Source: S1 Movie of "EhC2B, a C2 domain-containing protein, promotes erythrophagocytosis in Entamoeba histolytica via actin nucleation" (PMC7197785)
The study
The authors examine EhC2B in the parasitic amoeba Entamoeba histolytica, using biochemistry with purified proteins, fixed and live imaging of trophozoites, and tests of the protein's role in the cell.

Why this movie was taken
It is part of the basic description of where EhC2B sits in living cells. Trophozoites (strain HM1:IMSS) stably express full-length EhC2B with GFP at its N-terminus. They were harvested, washed, put in BI-S-33 medium and left to settle in glass-bottom dishes; no prey cells or drug treatment are mentioned for this movie. Single panel, live confocal imaging, shown in grey and labelled GFPEhC2B; brighter means more GFP-EhC2B. The yellow arrows were added by the authors. The caption gives a 100x objective (the methods say 60x). Scale bar 5 µm. 50 frames; the frame interval is not stated and no clock is visible in the two frames seen. The paper does not identify the dark round areas inside the cells or the small ring-like objects outside them.

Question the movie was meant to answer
How is GFP-EhC2B distributed in live trophozoites, and does this distribution change over time as the cells move and change shape?

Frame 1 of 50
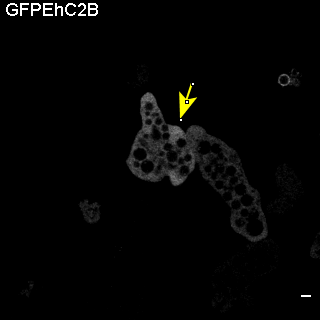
Entamoeba histolytica trophozoites crawl by pushing out blunt pseudopods, where actin assembly at the cortex and pressure-driven cytoplasmic flow work together, and they feed by engulfment and fluid uptake, which fills them with vacuoles. In other proteins, C2 domains often bind acidic membrane phospholipids, many when calcium rises, so EhC2B could move between cytosol and membrane as local signals change. The movie asks whether GFP-EhC2B follows the regions where the cell is reshaping.

At this moment the brighter trophozoite is extended in several directions, with a long finger-like projection and two shorter bulges, one marked by the arrow. GFP-EhC2B fills its cytoplasm and is excluded from many round compartments, probably vacuoles. The signal is highest in the short bulges and fairly high at the finger's tip, all poor in vacuoles, while no sharp plasma-membrane rim stands out. This could mean recruitment to protrusions, but organelle-free cytoplasm or a thicker region would also look brighter, and there is no cytosolic reference marker. The elongated neighbour touching it is dimmer, perhaps from lower expression or focal position; its vacuole-free cap resembles a pseudopod but is only slightly brighter than its body. One frame cannot show which projections are advancing.

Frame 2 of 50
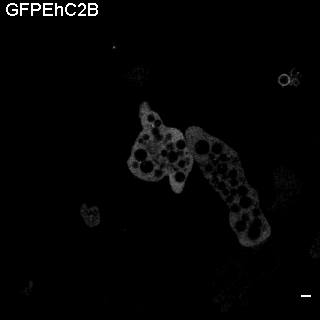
The brighter trophozoite is redistributing its protrusions: the long finger pulls back by about 4-5 µm and narrows, while the bulge on the opposite side extends by nearly 4 µm. Fewer vacuoles remain in the finger and one now fills the base of the growing bulge, so cortical contraction on one side is probably pushing cytoplasm toward weaker cortex elsewhere, although vacuoles could also have left the focal plane.

GFP-EhC2B stays high at the advancing tip but is lower at the retracting one. Both tips are vacuole-free, so lack of vacuoles alone does not easily explain the difference; the retracting tip may simply be thinner or out of focus. The bulge marked earlier stays bright but does not advance, so enrichment does not track extension strictly.

The dimmer neighbour's far end also pushes out by 2-3 µm and becomes slightly brighter. Most EhC2B remains cytoplasmic, with no distinct membrane rim.

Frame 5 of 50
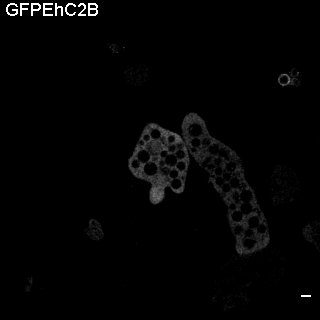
The brighter trophozoite abandons its long finger and opens a new protrusion on the opposite side. The finger is absorbed into the body first; then, in the last step, a rounded, vacuole-free lobe pushes out about 7 µm beside the earlier bulge. Its speed, round head and narrow neck suggest a bleb-like pseudopod, with contraction driving cytosol through weakened cortex, although the cortex is unlabelled.

GFP-EhC2B forms a bright patch at this site before the lobe emerges, as the edge there first bulges by about 3 µm, then fills the lobe throughout. It falls in the earlier bulge as growth stalls there, and at the contact with the neighbour. The signal thus follows changing sites of protrusion, possibly by local recruitment, but the early patch could also be organelle-free cytosol or a thickening out of plane. A round, vacuole-free compartment about 7 µm wide, evenly filled at slightly below cytosolic level, has also come into view; it is probably the nucleus, so EhC2B is not strongly excluded from it.

The neighbour's cap also advances about 6 µm, drawing its large vacuole forward. Its tip is dimmer than the first cell's lobe in absolute terms, but about 1.3-1.6 times brighter than the vacuole-poor cytoplasm of its own body, so this advance comes with moderate enrichment too.

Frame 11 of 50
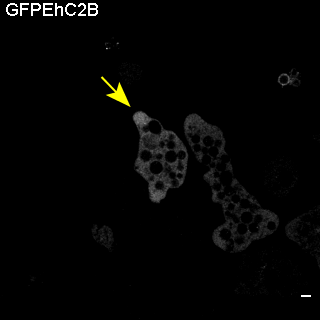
The brighter trophozoite reverses its protrusive activity. Its previous lobe lengthens briefly and stalls, then a vacuole enters the neck and the lobe broadens and shortens slightly. A small bud then opens at the opposite pole, reaching 4-5 µm in its first step, and leans over as it grows within two more frames into a pseudopod about 10 µm beyond the old edge. A large vacuole is carried to its base and pressed against the cell edge, which fits pressure-driven flow through a locally weakened cortex. The probable nucleus comes to lie just behind it, at the front of the body.

GFP-EhC2B is brightest in the new pseudopod, now marked by the arrow, at about 1.8 times the clearest cytoplasm of the body, and fades partly in the stalled lobe. No clear patch precedes this bud, so the early accumulation suggested at the previous site is not a consistent forerunner.

The neighbour also throws out a rounded, vacuole-free side lobe in one frame, later merging it into a broad front, while its far end forks. These lobes brighten less, to roughly 1.3-1.4 times that cell's own cytoplasm, so lack of vacuoles alone probably does not explain the stronger enrichment, though expression and thickness may differ between the cells.

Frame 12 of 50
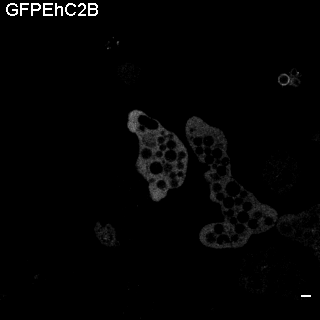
The brighter trophozoite keeps pushing cytoplasm into its new pseudopod, which now broadens rather than lengthens: its front swells about 4 µm sideways while its tip hardly advances. The large vacuole at its base becomes an elongated, peanut-shaped compartment reaching into the head. Flow may be squeezing one vacuole through the neck, but the dark section is also larger, so a second vacuole may have joined it or entered the focal plane.

GFP-EhC2B stays high in the crescent of cytoplasm left between vacuole and front, so the enrichment persists with a vacuole inside the pseudopod. The opposite lobe also stays bright although it does not advance, so signal still marks protrusions rather than extension itself. Neither has a distinct membrane rim.

The neighbour shifts cytoplasm and several vacuoles into one branch of its forked end, which extends 6-7 µm as its opposite cap draws back slightly. That fast extension shows little enrichment, only about 1.2 times the cell's own cytoplasm, which argues against a strict requirement for strong visible accumulation.

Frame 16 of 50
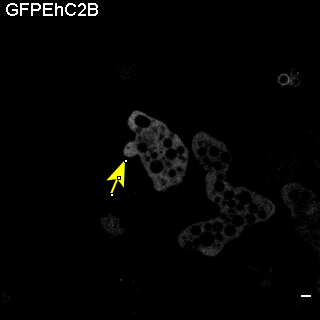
The brighter trophozoite opens a third outlet for its cytoplasm. While the vacuole-filled pseudopod stays in place, the opposite lobe withdraws steadily by about 5 µm; then, within the last step, a round, narrow-necked bud shoots about 7 µm from the smooth flank between them. A vacuole lies at its neck, perhaps held back there. The speed and shape again suggest pressure breaking through locally weakened cortex.

GFP-EhC2B fills the new bud, marked by the arrow, above the level of most of the body. No clear patch precedes it, so enrichment probably arises as cytosol flows in or just afterward. The withdrawing lobe fades almost to body level, so its brightness outlasted growth but not retraction. The old pseudopod's dark compartment becomes three-lobed, then one oval; fusion, separation or focal shift could explain this.

The neighbour pulls its cap in by about 8 µm while its branch advances about 11 µm with little enrichment, then stalls. A vacuole-free side lobe then opens behind that front at about 1.3-1.5 times the cell's own cytoplasm, a relative rise close to that in the brighter cell's bud, so the neighbour enriches EhC2B in some lobes and not in others.

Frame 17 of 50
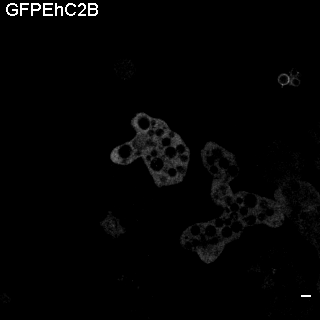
The brighter trophozoite turns its new bud into its main outlet. The tip advances another 6-7 µm, the neck widens greatly, and a large vacuole now fills much of the head. This is probably the vacuole seen at the neck, which would mean it was delayed only briefly. It also looks larger and darker, so a shift in focus or another vacuole entering the plane is possible. The probable nucleus shifts to the base of this pseudopod, as if carried by the same stream. The older pseudopod narrows and draws back slightly, and the opposite end pulls in 2-3 µm, as expected if contraction there supplies cytoplasm to the new site.

GFP-EhC2B is now highest in the cytoplasm ahead of the vacuole and weaker in the older pseudopod, so enrichment again favours the active front. It remains a broad cytoplasmic patch without a membrane rim.

The neighbour's cap retracts about 7 µm while the other arm of its fork advances about as far, reaching or overlapping a third, fainter cell; the branch that led before stays put. That arm shows no enrichment, whereas the side lobe extends about 4 µm into a vacuole-free wedge at about 1.4 times the cell's own cytoplasm.

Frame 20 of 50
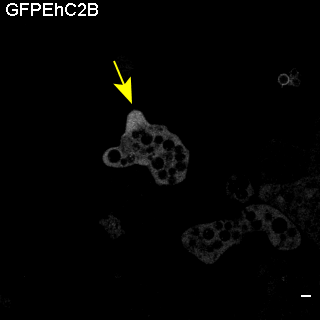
The brighter trophozoite switches outlet again. Its left-behind older pseudopod is absorbed into the body, while the vacuole-filled one advances about 4 µm more, then stalls and dims at its front. A low, vacuole-free bulge then appears in the notch between them, beside the probable nucleus, and in the last step rises about 8 µm into the blunt pseudopod marked by the arrow. Vacuoles stay lined up at its base, as if held back while cytosol passes.

GFP-EhC2B is strongly concentrated in this bulge from its first appearance, at nearly twice the level of equally vacuole-free cytoplasm in the body, and then fills the pseudopod without a membrane rim. This favours local enrichment early in protrusion over simple vacuole exclusion. A smaller bright patch on the opposite flank does not extend.

The neighbour's front advances about 10 µm, curving along the third cell without clear enrichment, while its side lobe stalls, takes in vacuoles and dims. The bridge to its cap first rounds into a vacuole-free ball, about 1.4 times the cell's cytoplasm, then vanishes from this plane, and the cap is left as a fading, vacuole-filled remnant. It may have lifted out of focus or been pinched off.

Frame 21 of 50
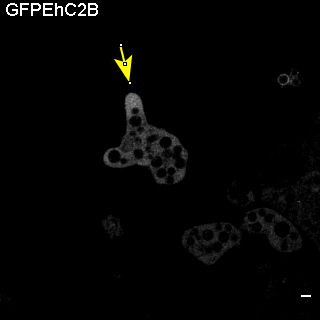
The brighter trophozoite keeps its newest pseudopod as its main outlet, driving the tip forward another 8-9 µm or so while the shaft stays about equally wide. The vacuoles held at its base now follow: a small one leads and a large one enters behind it, so the barrier I suggested is brief. Cytosol probably surges in first and larger organelles are swept along once flow is established. The older pseudopod keeps its vacuole and barely moves.

GFP-EhC2B remains highest in the advancing tip and declines along the shaft to near body level at the base, still without a membrane rim. The low signal in the cytoplasm between the basal vacuoles suggests that enrichment stays with the front rather than with everything that has flowed in, though local thickness could contribute. The bright patch on the opposite flank again does not extend.

The neighbour's narrow bridge disappears, leaving two vacuolated bodies almost touching; they may be separate cells, a cell being pinched apart, or one joined out of plane.

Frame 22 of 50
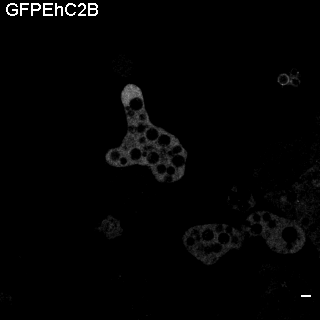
The brighter trophozoite keeps feeding its newest pseudopod, but extension slows: the tip gains about 4-5 µm, half the previous step, and the head widens by about 2 µm. The large vacuole travels about 9 µm, faster than the tip, overtaking or displacing the small one that led, and more vacuoles now occupy the shaft behind. Cytoplasm is therefore still streaming forward, probably driven by contraction of the body, while the older pseudopod and rear draw in only about 1 µm each.

GFP-EhC2B is brighter in the tip, and its earlier gradient becomes an abrupt drop at the vacuole, with the shaft behind near body level. Incoming cytoplasm is thus not bright merely because it lies in a protrusion, favouring retention at the front. The vacuole may also restrict mixing, and a thicker head could add signal. Most of the bright patch on the opposite flank has faded without producing a pseudopod.

The dim bodies nearly touch again, so their relationship remains unclear.

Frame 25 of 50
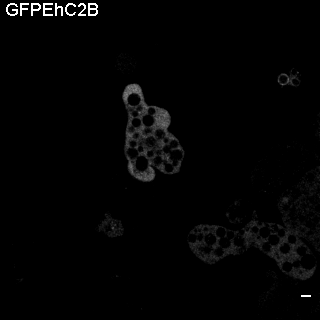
The brighter trophozoite stalls its main pseudopod and splits its outflow between two new sites. The older vacuole-filled pseudopod collapses first, shrivelling at its edge and disappearing into the body. A small bulge appears on the main pseudopod's flank, then swells into a round lobe about 11 µm beyond the old edge. A second lobe bursts out near the collapsed pseudopod's base, reaching about 6 µm in one step and 8 µm by the next, with a large vacuole following. Contraction during the collapse probably supplies pressure for both.

GFP-EhC2B is strongly enriched in the second lobe from its first appearance, but the flank bulge is only modestly bright until it expands. Enrichment thus accompanies both extensions with different timing. The stalled tip dims only partly, showing again that signal outlasts growth. No membrane rim appears.

The dim right-hand body advances about 13 µm with only a slight rise at its front, and a broad vacuolated bridge now links the two bodies. This favours one cell, though overlap remains possible.

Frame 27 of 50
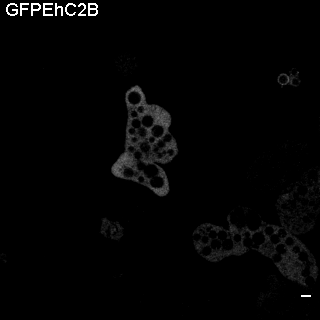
The brighter trophozoite splits its newest lobe into two competing branches. A side lobe first shoots out about 8 µm in one step and then stalls. In the next step the original branch turns away and extends about 8 µm, with two large vacuoles inside. The rear flank draws in by 3-5 µm, so body contraction probably supplies the flow, diverted as resistance changes at each front.

GFP-EhC2B is highest in the side lobe when it bursts out, then weakens slightly as it stalls. The other branch extends just as far with only a slightly bright cap, close to the level of comparable body cytoplasm, so this cell too can protrude fast without marked enrichment. The older vacuole-tipped pseudopod loses most of its cytoplasmic cap, whereas the flank lobe keeps nearly all its brightness although it no longer grows. No membrane rim appears.

The dim pair keep their broad, vacuole-containing bridge as one end advances and the other draws in about 3 µm. The faint remnant of the former cap now meets this bridge and begins to merge with its outline, which suggests it was part of the same cell lying above or below the plane.

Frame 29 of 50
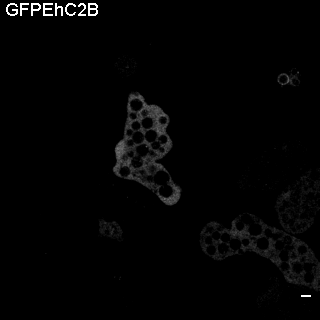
The brighter trophozoite keeps one branch as its outlet, then opens another. The vacuole-carrying branch advances about 6 µm, then stalls and broadens slightly as its leading vacuole moves up into the cytoplasmic cap. Meanwhile the side lobe stops growing and a vacuole fills its tip. A smooth, vacuole-free bulge then pushes out about 4-5 µm from the flank just behind it. The older vacuole-tipped pseudopod shortens by about 3 µm and the opposite flank by 2-3 µm, so contraction there probably helps drive this outflow.

GFP-EhC2B is brightest in the new bulge, with no distinct patch at that edge one frame earlier, while the side lobe and the older flank lobe both dim before withdrawing appreciably. The stalled branch keeps a bright cap, so signal again marks new fronts but can outlast their growth. No membrane rim appears.

The dim pair draw in one end by about 4 µm while the other advances, and remain continuous. The faint remnant is now fully joined to the bridge as a vacuolated bump, with a wedge of cytoplasm at its base that is the brightest GFP-EhC2B in this cell. Its return strengthens the single-cell reading.

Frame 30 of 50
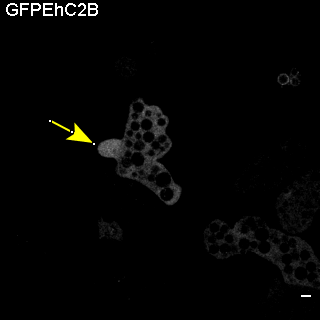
The brighter trophozoite turns its small flank bulge into its main outlet: in one step the tip shoots about 8-9 µm outward as a smooth, blunt pseudopod. Vacuoles stay behind at its base, again as if cytosol surges in ahead of the larger organelles. The older vacuole-tipped pseudopod shortens by another 3 µm or so, the neighbouring side lobe shrinks by about 2 µm as the vacuole in its tip disappears from view, and the opposite branch stays stalled. Contraction of these parts probably supplies the flow.

GFP-EhC2B was already concentrated in the low bulge and now fills the pseudopod almost evenly, falling off near the basal vacuoles. Enrichment thus preceded most of the extension here. The stalled branch's cap, also vacuole-free, is clearly dimmer, so missing vacuoles alone do not explain the signal, though thickness could contribute. No membrane rim appears.

The dim cell draws in one end by about 2 µm and stays continuous.

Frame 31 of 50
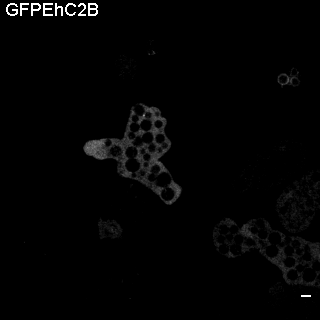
The brighter trophozoite keeps its new pseudopod as its main outlet. The tip gains another 7 µm or so with a slight step in its outline, perhaps a second surge from the first head. A small and a larger vacuole have entered the shaft, repeating the earlier sequence of cytosol first and organelles after. The older vacuole-tipped pseudopod shortens by 2-3 µm while the opposite branch stays stalled, so contraction at the shrinking end probably feeds this outflow.

GFP-EhC2B was nearly even through the pseudopod, but is now confined to its front 10-12 µm; the shaft behind, bright one frame ago, is near body level. The enriched cytoplasm may have moved forward as a plug, or EhC2B may be released behind and recruited anew ahead; thickness could add to the contrast. No membrane rim appears.

The dim cell draws its end in by 4-5 µm, and its bridge narrows and brightens slightly without extending.

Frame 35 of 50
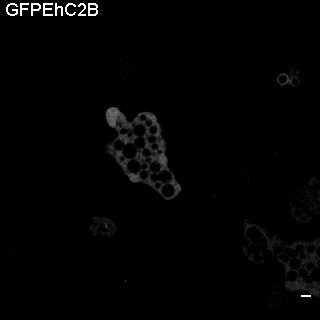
The brighter trophozoite abandons its main pseudopod and breaks out beside it. The old tip gains about 2 µm, stalls, and tapers as its vacuoles sit close behind. In one step a round, narrow-necked, vacuole-free bud then bursts from near its base to about 6 µm beyond the old edge, as the old tip pulls back 5-6 µm. The bud gains another 7 µm while the old pseudopod collapses to a faint, ragged stub, so retraction probably feeds the new outlet. Small vacuoles gather at its neck; the opposite branch stays stalled.

GFP-EhC2B shows no clear patch at the site beforehand but fills the bud strongly, then stays brightest in the head. The old tip partly dims before withdrawing, which fits EhC2B leaving a failing front, though thinning could contribute. A small patch on another flank does not extend. No membrane rim appears.

The dim cell draws its end in by roughly 15 µm, and its bridge fades to a faint link, probably as it thins or leaves the plane.

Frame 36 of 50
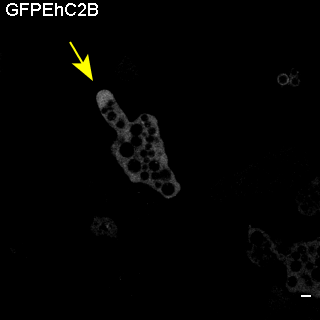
The brighter trophozoite commits to its new bud and turns it into a straight, finger-like pseudopod, driving the tip about 9 µm forward in one step. The small vacuoles held at the neck now run up the shaft in file, nearly to the cap, again as if cytosol opens the way and organelles follow in the stream. The abandoned stub pulls in another 4-5 µm and rounds into the flank, while the opposite end moves less than 1 µm, so resorption of the failed pseudopod probably supplies part of the flow.

GFP-EhC2B stays in a cap of roughly the same size at the front, ending abruptly at the leading vacuoles, with the shaft behind near body level. A cap that keeps its size while the tip advances fits either a coherent plug carried forward or continual recruitment to the front; bleaching one region would be needed to separate them. No membrane rim appears.

The dim cell draws in its end by about 2 µm, and its link thins to a strand.

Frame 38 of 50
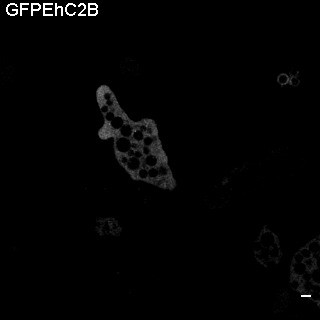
The brighter trophozoite lets its finger-like pseudopod stall and opens a side outlet at its base. The tip gains only about 2 µm, then almost stops as small vacuoles move into its cap and larger ones follow. In the notch beside the shaft, a vacuole-free bulge pushes out about 5 µm in one step, then gains 3 µm and rounds into a narrow-necked, bleb-like bud. The abandoned stub is absorbed, and the rear pulls in 2-4 µm as its large vacuole disappears from view, so contraction there probably feeds the bud.

GFP-EhC2B fills the bud, while the bright cap of the stalled finger becomes shallower and only slightly dimmer at its peak, and its sharp rear boundary blurs. Mixing around the incoming vacuoles or release of EhC2B could explain this. Only body-level signal lay at the site beforehand, and no membrane rim appears.

The dim pair's strand vanishes and a gap of about 5 µm opens. Separation of one cell into two is possible, as is a link that has left the plane.

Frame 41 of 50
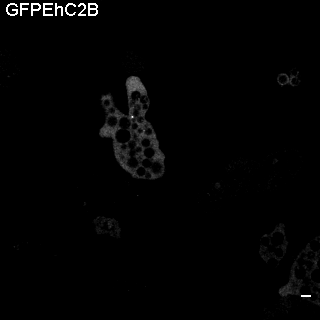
The brighter trophozoite leaves its side bud stalled and breaks out on the opposite side of the old finger. A narrow-necked bud, marked by the arrow, bursts about 8 µm from the shoulder in one step, gains roughly as much again, then slows to about 5 µm as a broad pseudopod. The rear rounds and draws in several micrometres, and the finger finally shrivels to a ragged, vacuole-filled stub, so both probably feed the flow.

GFP-EhC2B fills the bud without a clear patch beforehand. Vacuoles first crowd near the front, but the tip then pulls ahead, and the bright cap deepens from about 5 to 8 µm at similar width while the shaft stays near body level. That fits recruitment or retention at the front better than a fixed plug, although out-of-plane flow remains possible. The stalled bud dims late, and no membrane rim appears.

The dim right-hand body also extends a short protrusion, at least 1.5 times its own cytoplasm, so marked enrichment again is not confined to the brighter cell. It stays separate from its partner in this plane.

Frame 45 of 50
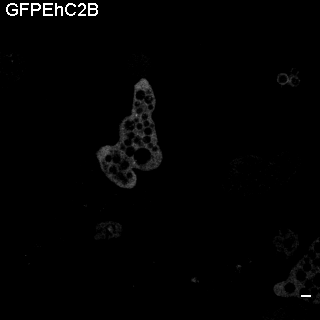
The brighter trophozoite stalls its broad pseudopod and redirects outflow to the flank near its rear. It absorbs the old stub and stalled side bud as a low bulge forms there, then drives that bulge about 7 µm outward in one step as a round lobe. Many vacuoles follow, and the lobe then turns, growing as much as 8 µm rearward and leaving a cleft against the body. The resorbed parts probably supplied much of this flow. In the rear body one vacuole grows to 8-9 µm wide while the vacuole beside it remains; a shift in focus or fusion with one out of plane could explain this.

GFP-EhC2B is already concentrated in the low bulge, fills the lobe as it bursts out, then fades to moderate edge patches as vacuoles enter. The final rearward growth has only modest signal. The stalled pseudopod's cap shortens, narrows and dims with little retraction, consistent with gradual loss of EhC2B, although thinning could contribute. No membrane rim appears.

The right-hand cell's bright protrusion gains about 3 µm, takes in a vacuole and dims, the same sequence in another cell.

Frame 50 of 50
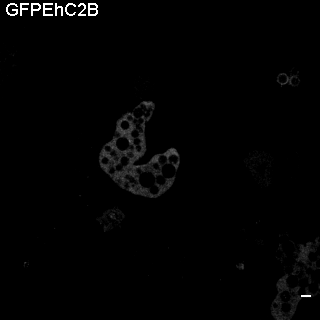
The brighter trophozoite makes its rear lobe the main outlet and drains the old front into it. The lobe curves around the rear, its edge advancing about 8 µm in the first step and 6-7 µm in each of the next two. It then turns again with a smooth bulge of about 6-7 µm, which narrows and slows to 4-5 µm. The old pseudopod draws in about 12 µm and becomes a necked, vacuole-filled stub, probably feeding this flow along with the shrinking rear body; large vacuoles move into the lobe.

GFP-EhC2B stays near body level at the vacuole-crowded front through these three fast advances, rises to about 1.5 times the cytoplasm in the vacuole-free bulge, then falls within one step as vacuoles enter. It also fades in the old cap. Overall, EhC2B is cytoplasmic with transient enrichment in many new protrusions, never as a distinct membrane rim; the body signal declines only about 10% over the movie, so bleaching does not explain the fading fronts. Thickness remains a partial explanation.

The right-hand cell extends a vacuolated lobe more than 10 µm without marked enrichment, so visible accumulation is common but not required. Its faint, vacuole-filled partner meets it again in this plane.

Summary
Entamoeba trophozoites move by opening short-lived outlets for their cytoplasm. Contraction probably pushes cytosol through locally weakened cortex, as suggested by round, narrow-necked buds advancing 6-10 µm in one frame interval (interval not stated; cortex not labelled). Earlier work on this amoeba also describes exploratory blebbing before pseudopods grow (PMC10217974). The brighter cell pulled in its first finger and opened a lobe by frame 5, then reversed by frame 11. It opened further outlets around frames 16, 20, 25, 30, 35, 38 and 41, then sent its flow to the rear flank in frames 43-50. New outlets often grew as older ones shrank, so resorbed parts probably supplied cytoplasm. Cytosol usually entered first and vacuoles followed (20-22, 30-31, 35-36). GFP-EhC2B filled the cytoplasm, rose in many new protrusions, and faded as they stalled, took in vacuoles or withdrew. The dimmer neighbour did the same in some lobes, reaching about 1.3-1.6 times its own cytoplasm (frames 4-6, 16-17, 41), but not in others (17-25). It is best read as one cell until about frame 36, because a lobe that had faded from the plane rejoined it in frames 26-29; the later separation stays unresolved.

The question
GFP-EhC2B is distributed through the cytoplasm, excluded from the vacuoles, near cytosolic level in a round compartment that is probably the nucleus, and shows no distinct plasma-membrane rim at this resolution: the signal rises from the edge inward without an edge peak. Its distribution does change: signal concentrates in new protrusions (frames 16, 20, 25, 30, 35, 41) and moves to the next outlet as older ones fade. Most new fronts reach about 1.2-1.9 times the brightness of body cytoplasm equally far from any vacuole or edge, so vacuole exclusion alone is unlikely to explain it. Enrichment sometimes precedes most of the extension (20, 30, 43), but often no patch is seen beforehand (11, 16, 35, 41). Bright patches can fail to extend, and both cells can extend without marked enrichment (17, 27, 46-48, 50). The movie therefore answers the descriptive question clearly for one well-seen cell, but only partly shows specific recruitment, because thickness is uncontrolled and there is no free-GFP reference. It does not show that EhC2B drives protrusion.

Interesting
First, the bright cap stays at the front while the shaft behind falls near body level (31, 36), and it deepens in frame 41. EhC2B may be retained or recruited there, rather than carried as a plug. In one photobleaching movie of this study (S3), bleached protrusions refilled to about body level with a half-time near 8 s, so much of the protein is mobile, but they did not regain their former enrichment within 40 s. I am moderately confident. Bleaching a cap while it advances, with free mCherry as a volume reference, would test this.

Second, cytosol enters new pseudopods before large vacuoles, and EhC2B often fades as they arrive. A transient actin mesh might hold vacuoles back and bind EhC2B. The sequence is well supported, the mechanism a guess. Co-imaging an actin reporter and a vacuole marker, with and without an actin inhibitor, would test it.

Third, new outlets often open beside or near the base of stalled ones (29-30, 35, 38, 41). The cortex there may be weakened, or a blocked front may divert flow. I am moderately confident of the pattern in this one cell. Mapping outlets in many cells, with labelled cortex and myosin II, would test it.

